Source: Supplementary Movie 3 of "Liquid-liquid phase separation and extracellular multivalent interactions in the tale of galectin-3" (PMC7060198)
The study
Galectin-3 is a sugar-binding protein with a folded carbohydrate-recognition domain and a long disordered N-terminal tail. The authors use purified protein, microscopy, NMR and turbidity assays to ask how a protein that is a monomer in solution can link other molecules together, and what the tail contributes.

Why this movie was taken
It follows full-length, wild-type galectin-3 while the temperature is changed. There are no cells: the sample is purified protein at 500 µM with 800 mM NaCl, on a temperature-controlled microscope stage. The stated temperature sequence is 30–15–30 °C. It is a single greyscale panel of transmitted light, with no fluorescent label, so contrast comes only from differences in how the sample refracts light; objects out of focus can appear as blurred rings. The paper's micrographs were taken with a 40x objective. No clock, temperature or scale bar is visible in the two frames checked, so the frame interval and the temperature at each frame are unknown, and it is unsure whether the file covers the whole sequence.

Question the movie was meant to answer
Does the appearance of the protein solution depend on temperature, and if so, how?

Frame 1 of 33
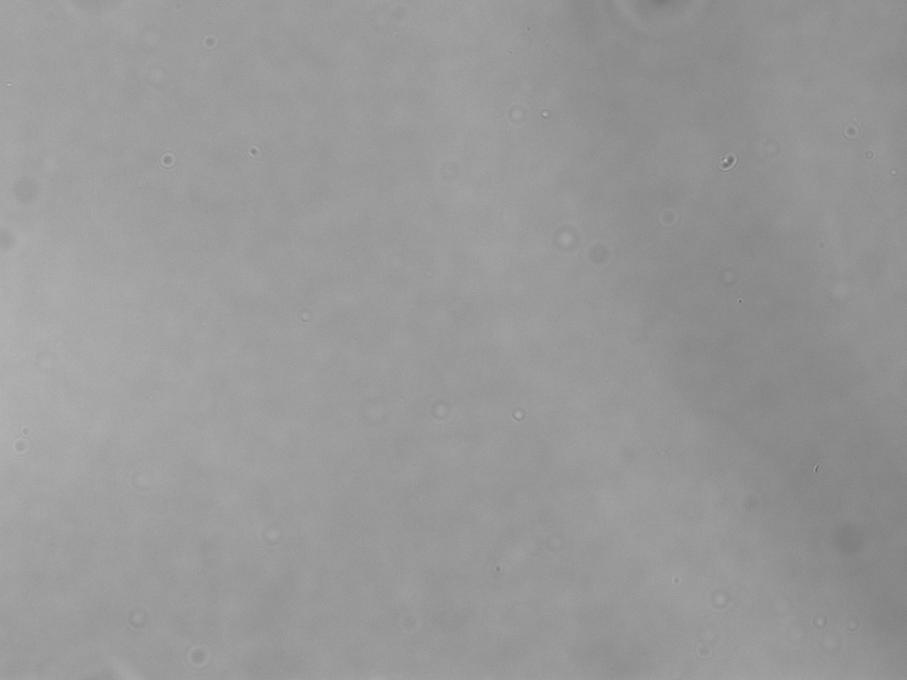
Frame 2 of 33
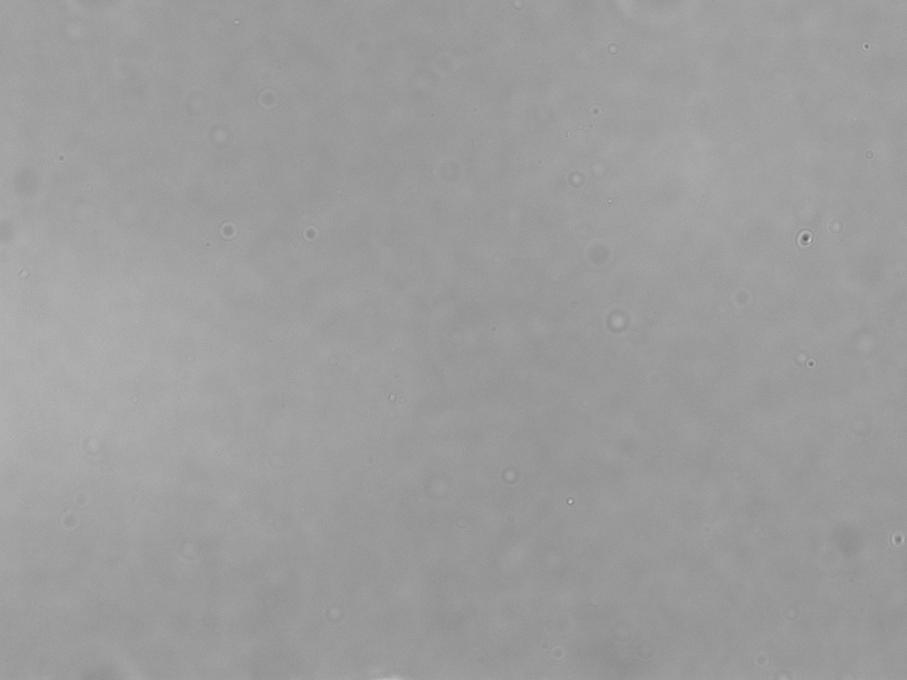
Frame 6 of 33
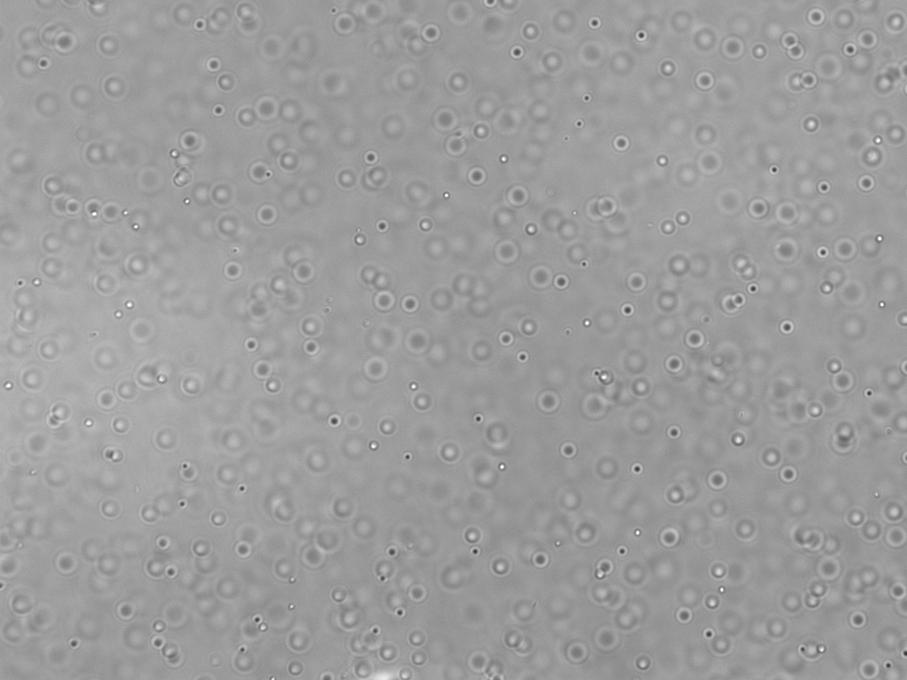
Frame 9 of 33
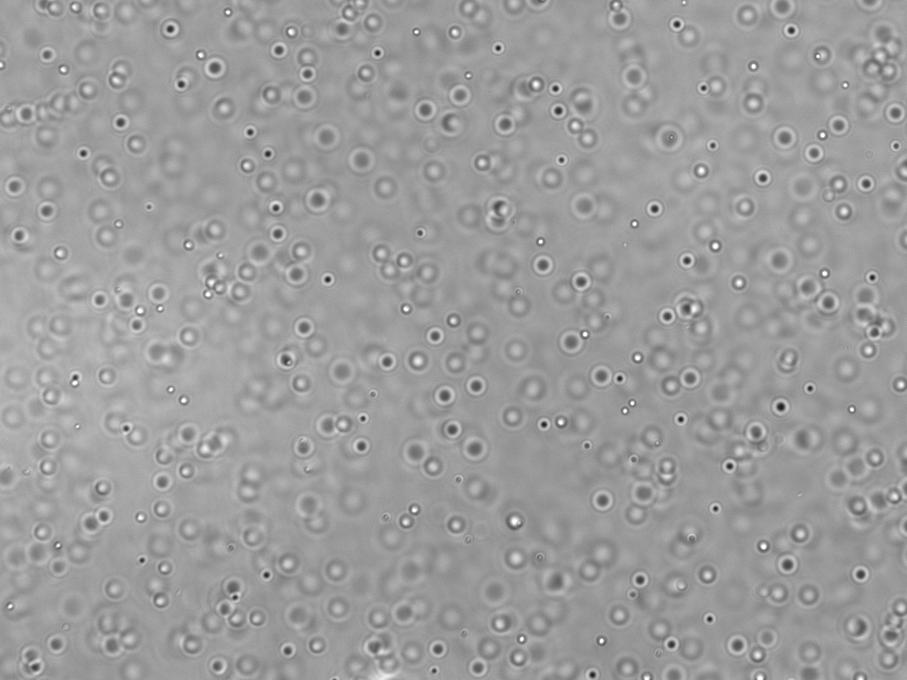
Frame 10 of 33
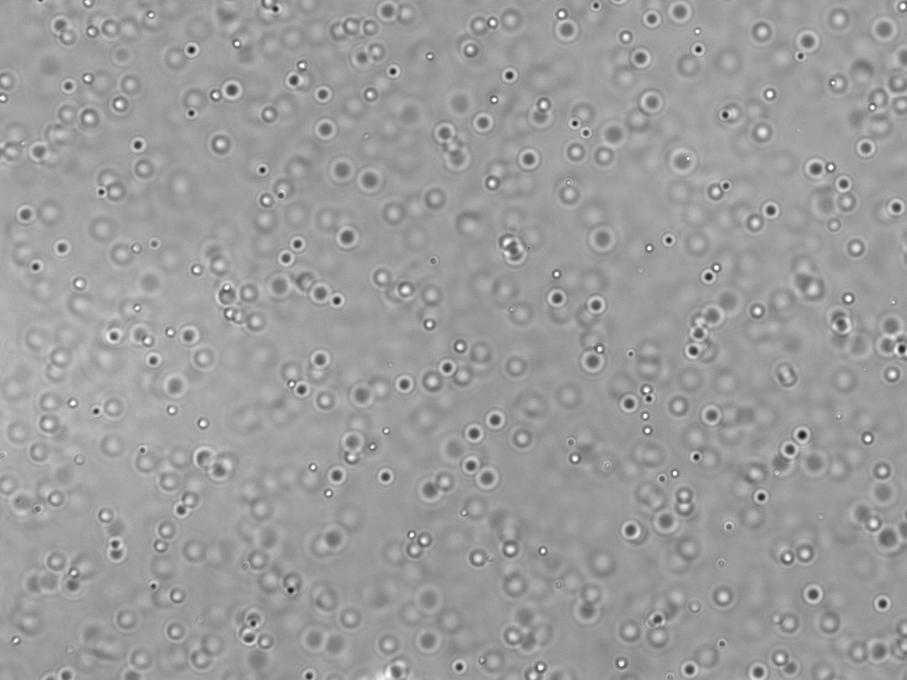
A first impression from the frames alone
The background optics switch with the protein state and may act as a built-in temperature marker. In the frames: a dark diagonal band with a blob at the top edge is present at frame 1 and gone by frame 2. It re-enters from the right at frames 16-17, and by frames 19-20 has nearly the same position and shape as at frame 1. It is absent again at frame 27. The bright lower-edge mark behaves the opposite way: clear at frames 3-11, faint or lost around frames 12-14, absent at frames 17-20, and back at frame 27 before droplets are numerous. The earlier notes treated the band as uneven illumination and the mark as fixed. Inference: both probably follow the stage temperature, for example condensation or thermal distortion of glass or optics, and do not come from protein. If so, frame 1 and frames 19-20 share one thermal state. If the band is condensation on cold glass, that state is the cool one, which would independently support demixing on warming. A band caused by thermal distortion would not give the direction.

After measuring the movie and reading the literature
Background shadows come from the apparatus, not protein
As a galectin-3 sample is warmed and cooled, a dark band and a bright speck come and go in the background; measurement shows that the speck is carried in and out of view by a shift of about 19 pixels in the stage or glass, while the band, probably moisture on cold glass, keeps growing after that shift has stopped and so is a poor thermometer.

What cannot be tested comes first: there is no buffer-only run, temperature log or humidity record, so causes below are inferred, and the band did not recur in either other movie.

The galectin-3 solution goes clear, cloudy with droplets, clear and cloudy again. The first reader saw the background change as well and asked whether it could reveal temperature. The changes are real. In this one movie a dark diagonal band appears in 2 of 2 clear phases: it covers 27% of the field at frame 1, is gone at frame 2, sweeps in over frames 16-23 to 36%, and falls to 4% at frame 24. A bright mark at the lower edge does the reverse, strong in frames 4-10 and 28-33 and at baseline in frames 14-25.

They are separate effects. Two of four tracked dust shadows, and a ring at the top edge, slide up as droplets return and back as they dissolve, by up to about 19 pixels; the other two dust shadows stay within 1.3 pixels vertically. So one optical plane moves against another, and the mark is an object carried into view with it (Spearman 0.90 over 17 frames), retracing on cooling. Heat moving stage or glass is the natural cause, but untested. Frame 1 differs sideways by 8.4 pixels from the later clear frames, so these do not clearly share one state. In Movie 1 an edge object drifts the same way on cooling, but only 1.2 pixels of this is well tracked.

The band does not follow that movement. In frames 18-22 the dust is still to 0.2 pixel while the band's edge advances from x = 653 to 500. Droplets remain visible inside it, so it lies outside the sample plane. Slow growth in the cold and quick clearing suit moisture on cold glass. The paper's own Supplementary Fig. 1a shows blurred background texture at 15 °C in 2 of 3 samples, gone or weaker by 17-20 °C. Against this, that texture is not a band, and Movie 1 has none in 30 sampled frames, most of them clear and cold. A slowly cooling optical part remains possible.

So an instrument origin is supported; use as a temperature marker is only rough for the mark and poor for the band. Independent support for direction is not needed: the paper states demixing on warming. Fig. 2g prints a strip without the band. The lesson is practical: measure droplets away from the right side and lower edge.

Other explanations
One temperature variable for both (first reader): the order mark / neither / band fits, but the band moves on while displacement is flat, and frame 1 differs by 8.4 px in x from frames 18-22, so those frames do not clearly share one state. About 15% for the band, unless the glass bearing it keeps cooling after the moving part has settled.
Thermal bending or refraction of glass making the band: about 12%; a slowly cooling part could mimic the sweep.
Sample edge or air bubble: about 8%. Movie 1 does have a shaded left edge that shifts about 20 px with temperature, which counts for this; droplets undisturbed inside the band count against.
Lamp or condenser change: about 5%. Away from the band the background varies by about 3 grey levels in clear frames (157-160), and dust at two places stays fixed; a seven-frame smooth sweep is hard to make by hand. Not excluded, as no metadata exist.
Protein origin of the band: under 3%; widest when droplets are gone, and out of the sample plane.
Mark as a heated bubble or mere focus change: about 8%. The top object also changes contrast, so some focus shift may accompany the displacement.
Repeated frames in the main movie: none (difference from previous frame at least 1.17). Rival values for the band are rough and overlap.

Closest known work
PMC7060198 (opened, passages): nearest. Same sample and movie; reports warming-induced demixing, and its Supplementary Fig. 1a shows cold-only background texture; it does not discuss it. Left as new: only the separation of a displacement from a band in this one file, an instrument matter.
PMC10116598 (opened, passages): humid air condenses on Peltier-cooled surfaces; dew point 15.4 °C at 20 °C and 75% humidity, so moisture near 15 °C is plausible; engineered metal, not microscope glass.
PMC9786690 (opened, passages): heating makes image features drift by tenths to several pixels; in the camera, not a sample stage.
PMC11329223, PMC11760603, PMC8978553 (search listings only, not opened): temperature stages and drift correction.

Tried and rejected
Registration of the whole left part failed on a library argument and was replaced by template tracking. Centroids were contaminated by droplets. The droplet-rich frames, first left out, were recovered with 3-frame medians, which smear time; frames 11, 12, 31 and 32 remain too weak. The second left spot is unusable in frames 1-4, 27 and 28 (clipped). The fixed right spot fails in frame 4 (r 0.71, droplet overlap). Movie 1 blob row count (28 to 61 rows), my first evidence for a repeat, is withdrawn as a measure of displacement: it jumps between frames 41 and 49 and is confounded by droplets; template tracking supports only the last 1.2 px. An earlier statement that the far background changes by 1-2 grey levels is corrected to about 3. Mark brightness in droplet-rich frames may include droplets. No rates in seconds are given, as the frame interval is unknown. Searches found no paper on this background.

